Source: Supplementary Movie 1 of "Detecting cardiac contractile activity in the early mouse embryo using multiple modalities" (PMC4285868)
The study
The authors develop ways to image the shaping of the heart and its contractile activity in early mouse embryos, using brightfield time-lapse, calcium dye imaging and atomic force microscopy.

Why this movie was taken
It is the long-term brightfield and fluorescence recording of morphogenesis. One live E7.75 embryo (Hex-GFP male crossed to CD1 female), with no experimental treatment, is held under a flexible arch of vacuum grease in static culture and filmed on a spinning disk confocal. Three panels: brightfield (left), GFP (middle), merge (right). Hex-GFP (green) labels endoderm cells, visceral and definitive. The distal end of the egg cylinder is toward the bottom, the proximal end toward the top, and the forming rostral side faces the viewer. Ten z-levels were taken every 8 min; how they were combined for display is not stated. The clock shows hours:minutes in culture, 00:00 to 18:00. Scale bar 100 µm.

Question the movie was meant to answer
How do the shape and position of the tissues in the forming heart region, and of the GFP-labelled endoderm, change during culture?

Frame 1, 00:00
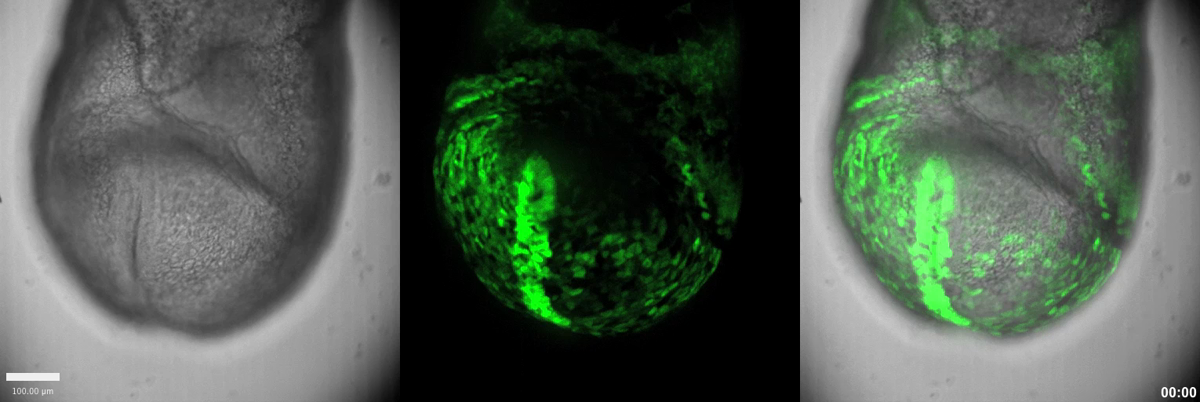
This mouse embryo is a cup of layered tissue about to build its heart and gut. Neural ectoderm lines the inside, endoderm covers the outside, and mesoderm spreads between them. In mouse embryos at this age, cardiac progenitors that left the primitive streak gather as a crescent rostral to the head folds. Endoderm beneath them supplies signals and folds inward to form the foregut, helping bring the crescent to the ventral midline, where it becomes a beating tube. The recording asks how these tissues move together over 18 hours. Hex-GFP follows mainly endoderm, so heart mesoderm must be read from brightfield shape.

At the start the embryo is still an open cup, with no heart tube or foregut pocket evident. An arched fold crosses its rostral face, probably the border of the head folds and the future cardiac region, and a shallow groove runs distally from it. Along that groove lies a dense strip of strongly Hex-GFP-positive cells, probably axial mesendoderm with the midline definitive endoderm beside it, since a related Hex reporter is strong in the midline axial mesendoderm at E7.5 (PMC5450328). Weaker, scattered cells cover the flanks, many elongated in arcs near the extraembryonic border; this mosaic fits definitive endoderm intermingled with visceral endoderm, which GFP alone cannot separate. The unlabelled area around the fold may lack Hex-expressing cells or curve out of focus.

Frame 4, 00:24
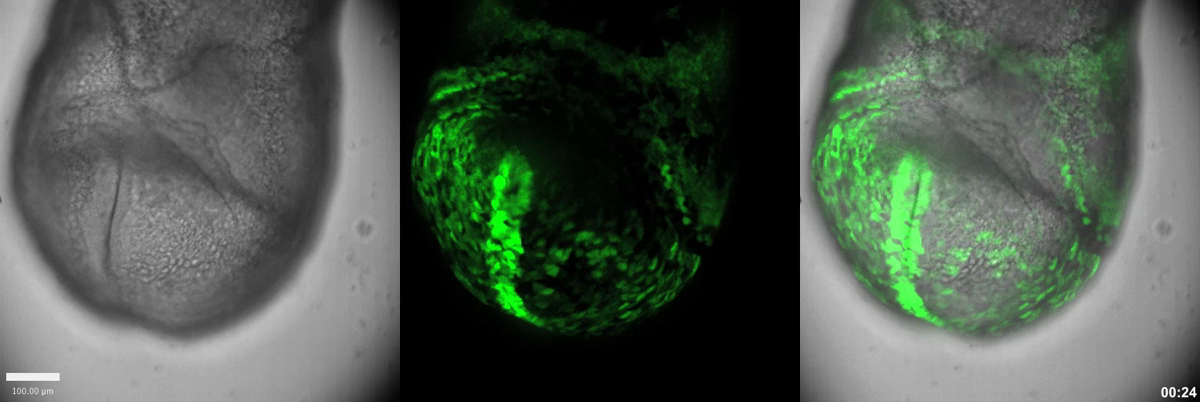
The endoderm moves as a connected sheet over these 24 minutes, with little rearrangement. Recognisable Hex-GFP cells in the midline strip and on the flank keep their neighbours as the whole embryo shifts sideways. That shift is mostly settling or drift rather than migration, and the strip neither spreads nor breaks up.

The clearest change is at the midline, where the groove sharpens steadily from a faint crease into a crisp line reaching almost to the arched fold. It lies within the Hex-GFP-positive strip, so this endoderm probably sits over the axial midline, where neural ectoderm bends between the rising head folds. Real bending could deepen the groove: in mouse neural folds, midline cells narrow apically and the tissue hinges there. But the notch at the distal outline also smooths out, so a slight tilt or focus change may explain much of the sharpening. No foregut pocket or heart tube is visible yet.

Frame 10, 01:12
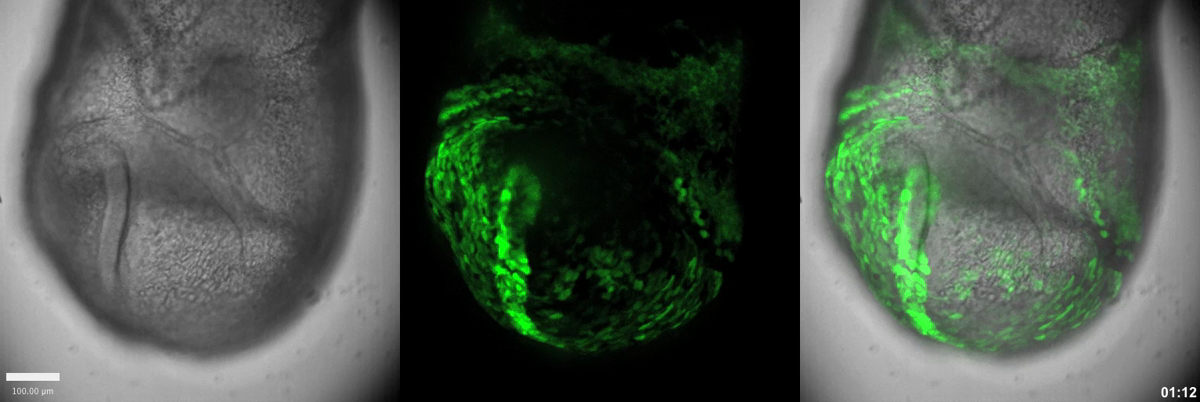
The midline is now folding more convincingly: over 48 minutes the single crease gradually opens into a narrow trough with two edges, rounded at its rostral end beneath the arched fold. The Hex-GFP strip narrows in step, mainly rostrally, where cells on one side of the crease dim and blur while the opposite row stays sharp. Those cells are probably being carried inward or turned edge-on with the bending tissue, rather than switching off Hex; true narrowing by cell intercalation cannot be excluded, but I see no clear neighbour exchange.

The flank endoderm still moves as a coherent sheet. Its cells look more crowded along the curved margin, where the outline now bulges beside the trough, and a crease continues from the arched fold onto that flank. This fits a head fold rising on that side, though the embryo also drifts and probably rotates slightly, which could foreshorten the flank. This trough is not itself evidence of a foregut pocket, and no heart tube is evident.

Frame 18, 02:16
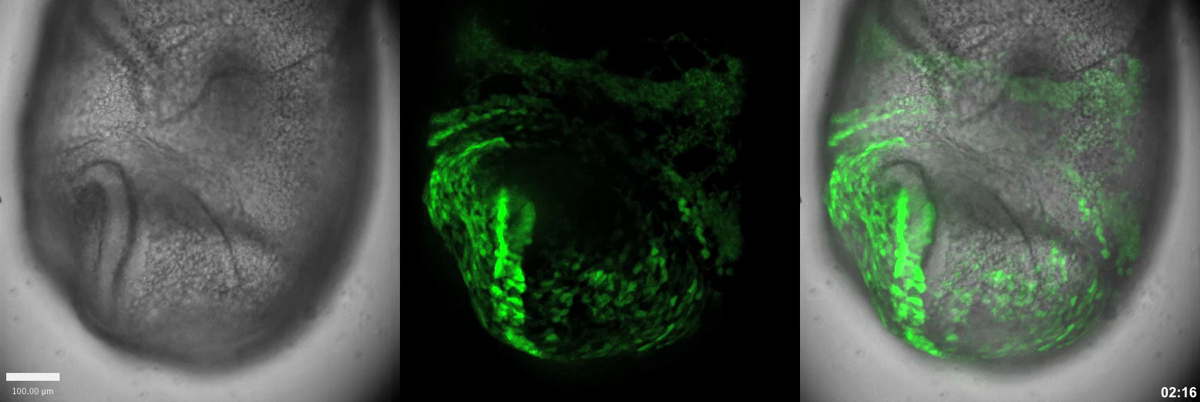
One head fold is now taking shape beside the midline: over this hour the trough's pale band widens and curves over rostrally into a smooth hairpin, while a further crease appears within the folded tissue beside it. The hairpin's inner limb runs along the midline and its outer limb turns down the flank, so it is probably the thick rim of one neural fold seen nearly edge-on, rather than a foregut entrance. The flank next to it bulges more, and the outline distal to that bulge turns concave, which supports a rising head fold better than drift alone.

The Hex-GFP midline tissue bends with this fold. Along the trough the strip thins to almost a single bright row, while a diffuse rounded patch of GFP beside it becomes clearer, probably labelled cells curving out of focus down the groove wall. Distally, the strip stays broad, and recognisable blocks of cells keep their order, so folding explains the change better than migration or lost expression.

On the opposite flank more labelled cells come into view, probably through slight rotation or focus change. No foregut pocket, heart tube or beating is evident.

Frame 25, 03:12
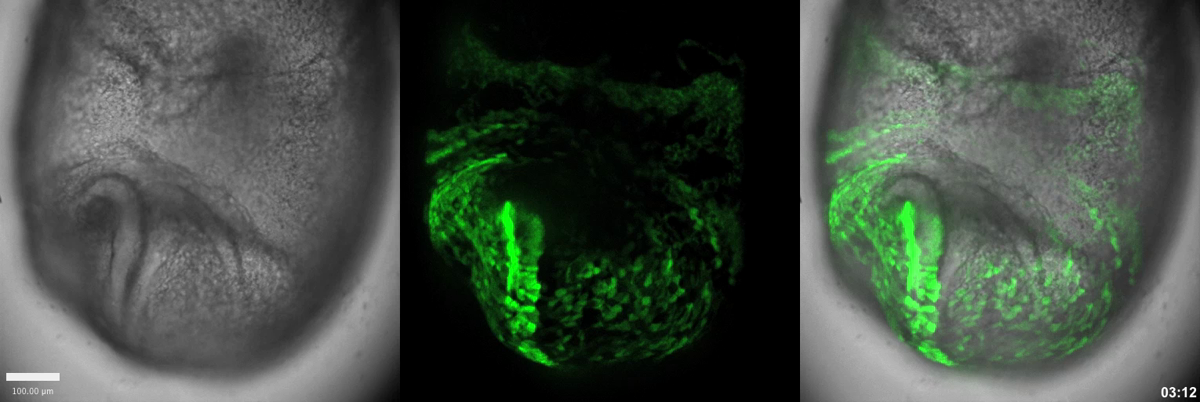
The head folds keep taking shape while the embryo as a whole drifts. Over these 56 minutes the hairpin thickens and its arch continues more clearly as a ridge across the neighbouring flank, probably the rim of the opposite head fold with the future cardiac region beside it. No depth is visible under the hairpin that would mark a foregut entrance, and the heart mesoderm cannot be resolved here.

The Hex-GFP tissue makes little movement of its own. The midline strip along its whole length, the flanks and the hairpin all shift distally by roughly 20 to 25 µm, and the extraembryonic border moves the same way. Whole-embryo drift or tilt therefore explains most of this displacement, and it is not evidence that a fold is advancing caudally. Only the arc of elongated cells near the border moves further, by about 35 µm, so the flank beside the rising fold may be drawn distally or turned edge-on.

The strip stays continuous and the diffuse patch beside it persists, supporting labelled cells on the wall of a curved groove. The bulging flank keeps its densely packed cells above a deeper concavity. No heart tube is evident.

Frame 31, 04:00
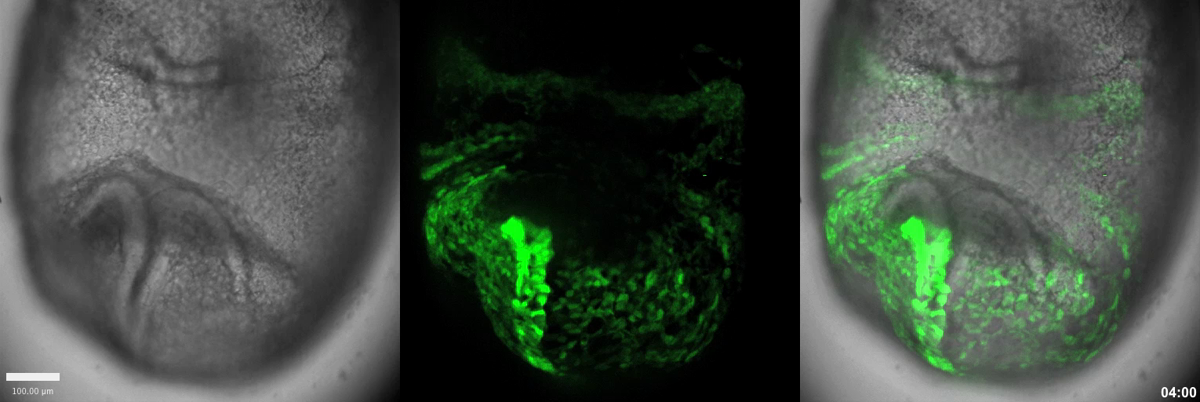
The rostral midline tissue is now becoming compact near the apex of the groove. Over 48 minutes the pointed end of the Hex-GFP strip gradually rounds into a bright knob. Beside it, the diffuse patch brightens and partly resolves into cells abutting the strip, reversing the earlier thinning. Labelled cells on the groove wall are probably crowding and turning toward the viewer as the tissue bends. Refocusing or rising Hex expression could also contribute, so the knob is not proof of new cells.

The knob moves distally by about 20 to 25 µm, but the arc of elongated cells and the extraembryonic border move about as far, so this is mostly whole-embryo drift. Against that drift, the distal part of the strip moves only about 10 µm, so the strip between it and the knob shortens slightly, in line with crowding. The hairpin rim hardly moves at all, which means the head fold is rising proximally relative to its surroundings.

The neighbouring flank now shows a second rounded arch under the common rim, supporting a pair of head folds with the groove between them. No foregut pocket or heart tube is evident.

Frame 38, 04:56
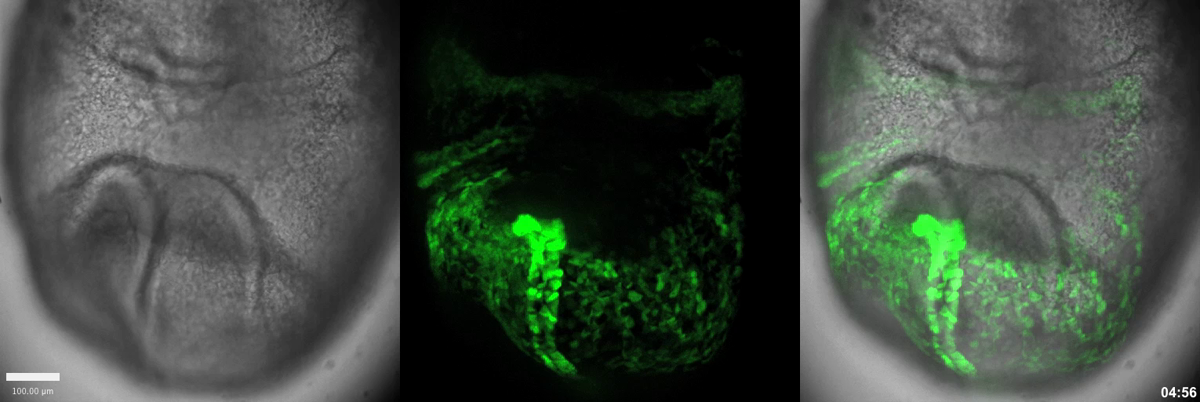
The rostral tissue now looks like two rising head folds meeting at a midline groove. Over 56 minutes the second arch gradually grows from a low slope into a tall rounded lobe matching the first. Slight rotation toward us contributes, since the whole midline shifts toward the second flank.

The midline tissue now starts to move on its own. The cells of the Hex-GFP strip slide about 25 to 30 µm proximally, toward a cap that stays nearly still, while the flanks shift only about 15 µm or less. The movement is strongest on the midline and fades to each side, so simple tilt of the embryo does not explain it; the axis is probably being drawn rostrally as the head folds rise, crowding cells under the cap. The strip also resolves into two rows with a dim gap distally, joined at the broad cap, probably axial mesendoderm or endoderm on the two banks of the groove.

Flank cells look fainter and more net-like, perhaps from flattening or a focus change. Hex is also known in endothelial precursors (PMC5450328), so some labelled cells may not be endoderm. No foregut entrance or heart tube is evident.

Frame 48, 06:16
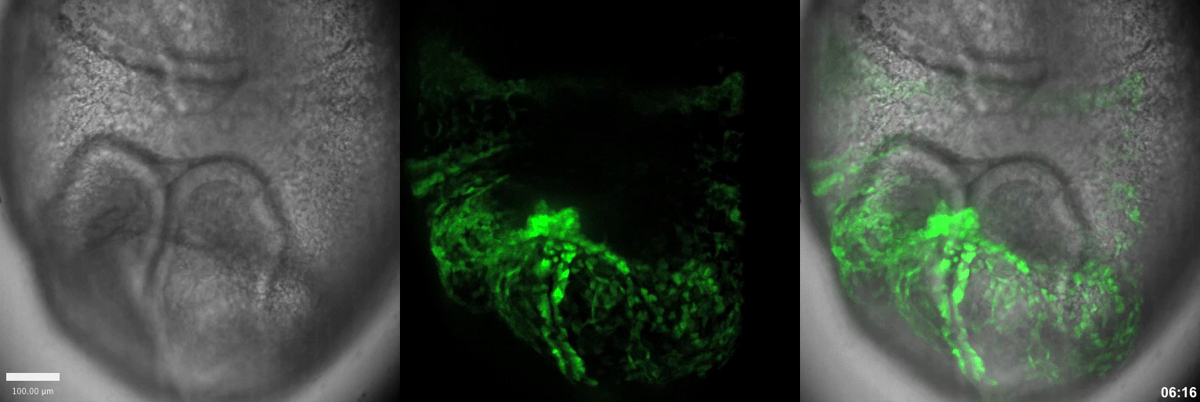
The head folds have become two distinct rounded lobes divided by a deepening midline notch. Slight rotation still brings the second fold toward us, but the notch deepens between the lobes and both rims rise by roughly 30 µm, so real growth or bending probably contributes.

The Hex-GFP endoderm now forms an arch. Its apex is the midline cap, and one limb sharpens gradually into a line of cells sloping distally across the second fold, along a crease in brightfield; a fuzzier band mirrors it on the other side. This is the first good candidate for a foregut lip, though its depth is unresolved.

The two layers now move past each other. Midline strip cells slide another 35 to 55 µm proximally toward the arch, while the cap stays in place and part of the neighbouring flank moves 15 to 25 µm distally. This opposed movement fits axial tissue being drawn rostrally beneath a fold of ventral endoderm. The strip's compact proximal end breaks into smaller, separated cells from about 05:52 as it reaches the arch, and the cap blurs; cell rearrangement or death cannot be excluded. Flank cells appear as thinner, net-like strands, perhaps stretched over the bulging folds or lying in deeper vessel-forming tissue. No heart tube is evident.

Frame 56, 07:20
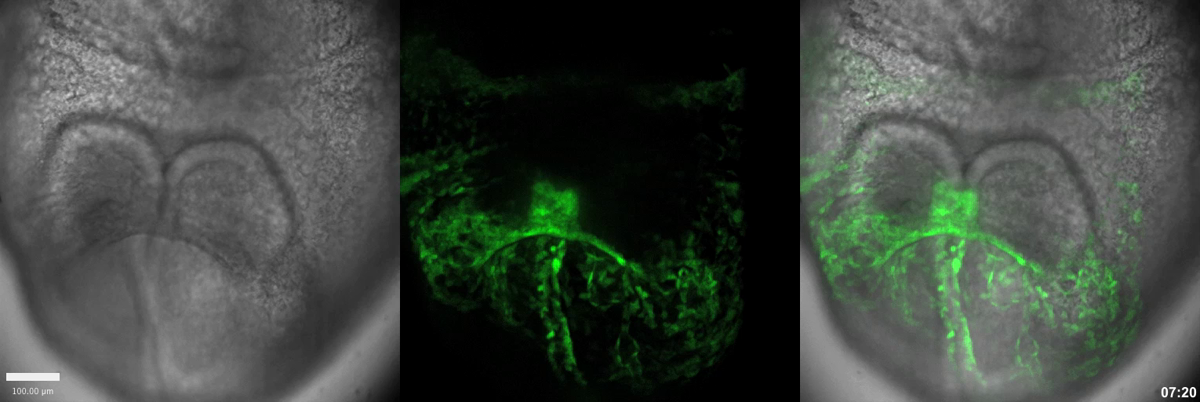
The endoderm is now forming a convincing foregut entrance. The fuzzy limb of the Hex-GFP arch sharpens to match the other, so by about 06:40 one continuous labelled lip spans the midline and then thins into a smooth curve. Brightfield shows the same arch, with the midline groove stepping out of line where it crosses, so a folded edge lies in front of the axis.

The dorsal midline slides under this lip. Cells of the two midline rows move 50 to 60 µm proximally, while the lip's apex moves only about 15 µm and the flanks beside it hardly at all. The small cells at the rows' proximal end become fewer because they reach the lip and pass behind it, although death of some remains possible. The foregut is therefore lengthening at least partly because axial tissue is carried rostrally with the rising head folds, rather than because the lip advances.

On the far side of the lip the midline cap stretches about 40 µm proximally into a dimmer, squarish patch. It is probably tissue lining the pocket roof or wall; its dimming fits stretching or depth better than lost expression. The rows that remain in view distally are probably axial mesendoderm or dorsal endoderm seen through the opening.

Cardiac mesoderm would be expected along this lip, but no heart tube is resolved.

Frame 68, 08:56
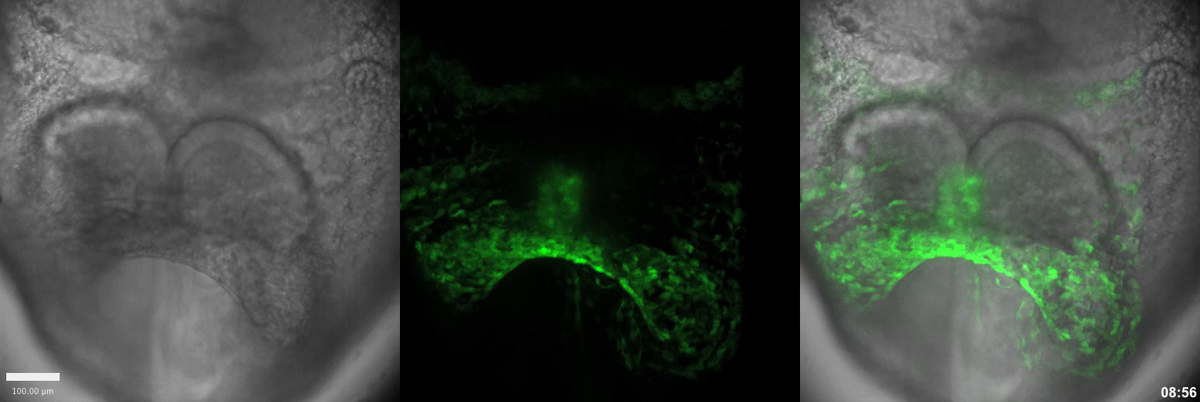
The endoderm is now turning the foregut entrance into a true pocket with a thick floor. The Hex-GFP lip ends about 40 µm further distal, mostly by 07:52; a sudden whole-embryo shift near 07:28 supplies roughly a third, and after 07:52 the lip creeps only about 10 µm. Over the same time the head folds rise proximally. Between them, the thin line gradually broadens into a band of densely packed labelled cells, matched by grainy tissue in brightfield that swells into a rounded flank lobe. Cardiac crescent mesoderm normally lies in such a band, against the foregut endoderm, so this is probably the forming heart region. Some net-like cells could be endocardial precursors rather than endoderm.

The two midline rows still slide proximally under the lip, by roughly 25 to 40 µm after 07:52. They also shorten from their distal end and are almost gone by 08:56, along with the ring of cells beside them. Because both fade together while the lip stays bright, the dorsal wall is probably receding behind the lip. A focus change also contributes, and reduced Hex expression cannot be excluded. The squarish roof patch blurs and dims too, fitting deeper foregut endoderm. No distinct heart tube is resolved.

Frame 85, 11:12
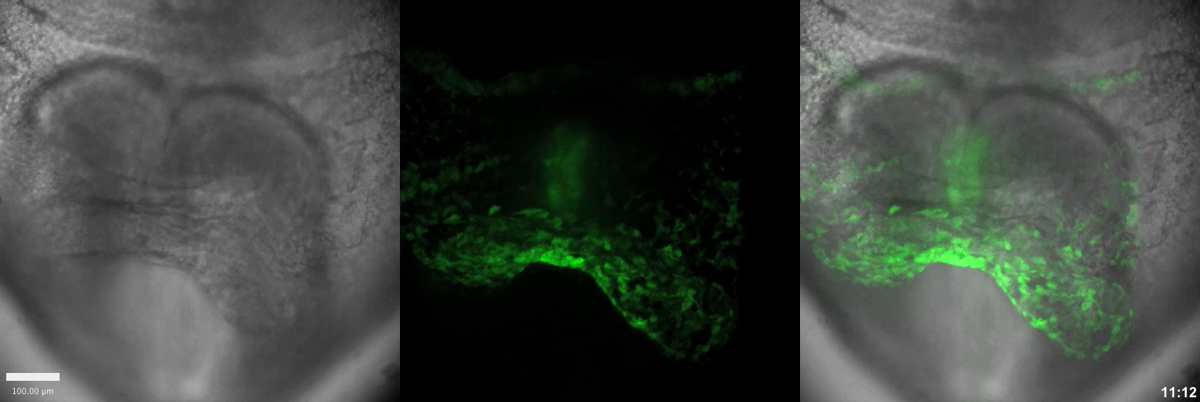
The forming heart region is now separating from the head, and at first the head does the moving. The head folds rise by roughly 60 to 70 µm, while the midline of the foregut lip stays nearly still until about 10:00 and then advances just under 20 µm distally. The tissue between them gradually stretches into a broader band. From about 09:44, transverse creases sharpen across this band, and a paler area opens beneath one fold. These probably mark the cardiac crescent and its pericardial cavity, but no distinct heart tube is resolved.

The roof patch of Hex-GFP endoderm lengthens with the rising folds and loses cell detail, while a dim gap opens between it and the lip. This supports a deepening foregut pocket, with dimming from depth or stretching. The lip's midline stays a compact, bright plate, but labelled cells in the flanking band become more separated. Those on the band's rostral edge line up along a crease; endocardial precursors remain possible.

The lateral lobes shorten distally and one slims, probably by being drawn toward the midline, although rotation could contribute.

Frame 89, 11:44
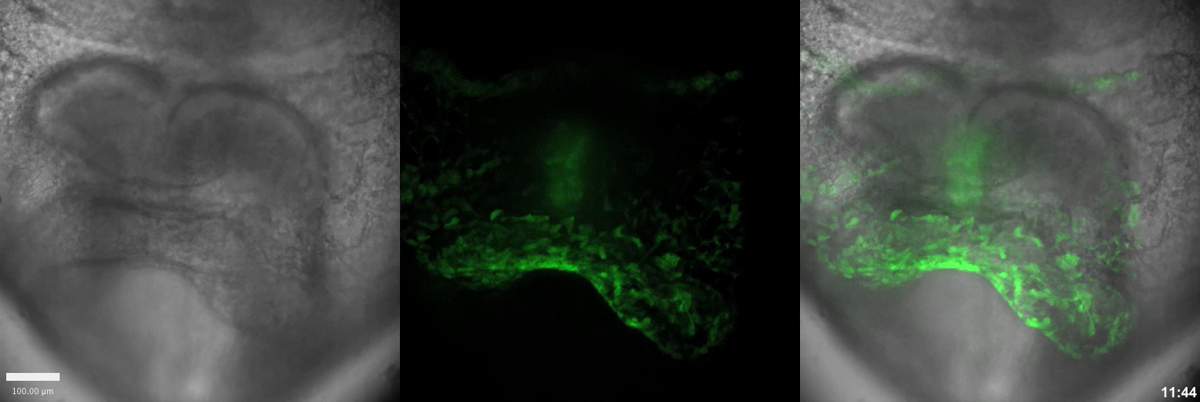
The foregut lip keeps advancing, with its central part leading. Over these 32 minutes its edge moves gradually about 10 µm distally, while the outer lobe's tip hardly moves, so the arch flattens. The compact Hex-GFP plate at its apex thins and spreads sideways into a smoother line. The endoderm is probably being stretched along the rim or rolled around it, as the floor of the pocket lengthens; a small tilt could add to the thinning.

The band's rostral edge shifts distally by at least as much, about 10 to 15 µm, but the roof patch stays nearly in place, so the dim gap between them widens slightly. This fits continued separation of the forming heart region from the head, while the head folds rise little.

On one side of the midline, labelled cells increasingly outline a pale, rounded area, and farther out some line up as strands between unlabelled gaps. This could be endocardial precursors forming a plexus, or endoderm spreading over swelling cardiac mesoderm. No distinct heart tube is resolved.

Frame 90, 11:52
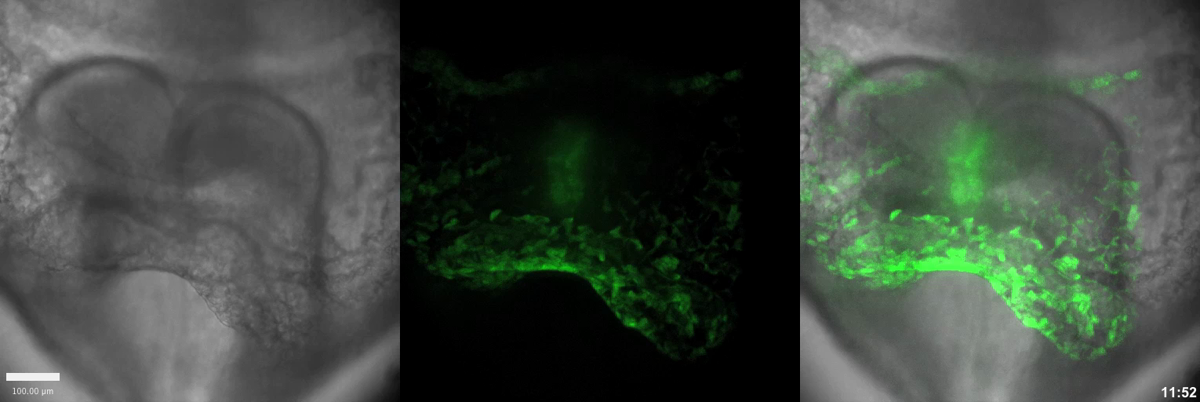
The embryo did not visibly reorganise over these 8 minutes. In the GFP channel, recognisable Hex-GFP cells along the lip, the band's rostral edge and the flank keep their positions and neighbours, and the roof patch stays put. The stronger GFP in the merge is therefore a display change, not a burst of Hex expression.

Brightfield jumps to a different focal plane, which helps with depth. The foregut lip becomes a crisp edge matching the brightest endoderm, supporting a true folded rim. The transverse creases blur away, so they probably lie at another depth, and their loss does not mean the tissue has unfolded. In this plane a curved contour runs from the band beside the pale area down into the flank lobe. It could be the edge of one cardiac crescent limb or its pericardial cavity, but unlabelled mesoderm cannot be identified by shape alone. No distinct heart tube is resolved.

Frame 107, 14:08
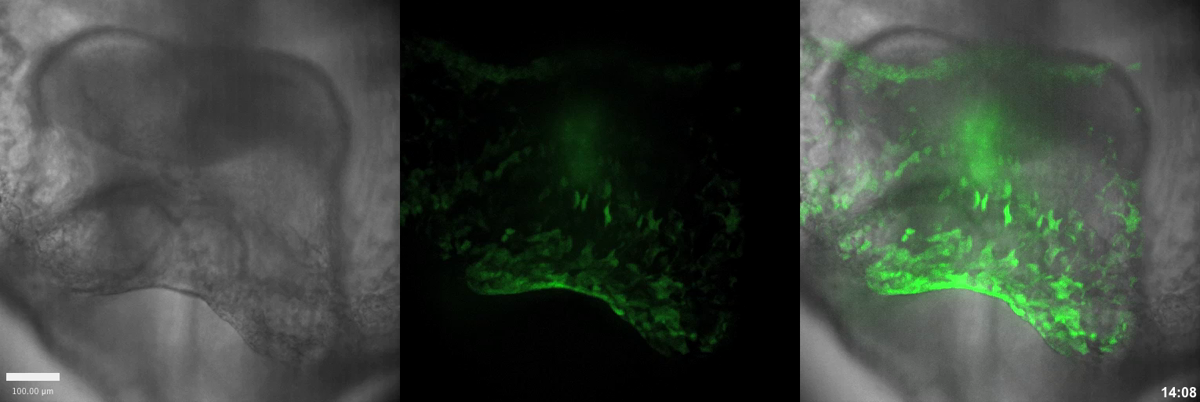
The forming heart region is now bulging on both sides of the midline, between the head and the foregut lip. From about 12:40, brightfield shows a dome growing on one side until its inner edge reaches the midline. Across the midline, the curved contour already seen at 11:52 bounds a second, narrower bulge, and by 14:08 both are clear at once; a small focus change at 14:00 sharpens the second. These are probably the two limbs of the cardiac crescent, approaching each other beside the pericardial cavity. In the study's companion movie of another E7.75 embryo, tissue in this position already beats. Here a closed heart tube is not resolved, and 8-minute sampling cannot follow beating.

The Hex-GFP lip and the band behind it move distally together by about 35 to 45 µm, while the head folds rise about 60 µm, so the foregut pocket keeps lengthening. One lateral end of the lip draws markedly toward the midline, by more than 70 µm, fitting medial folding.

In the widening gap, a pair of elongated labelled cells and a neighbour sharpen gradually and then hold position as the band moves away. They are probably stretched foregut endoderm or endocardial precursors coming into focus, not migrants. One bright cell on the band rounds up, then becomes two bodies at 13:36, probably dividing.

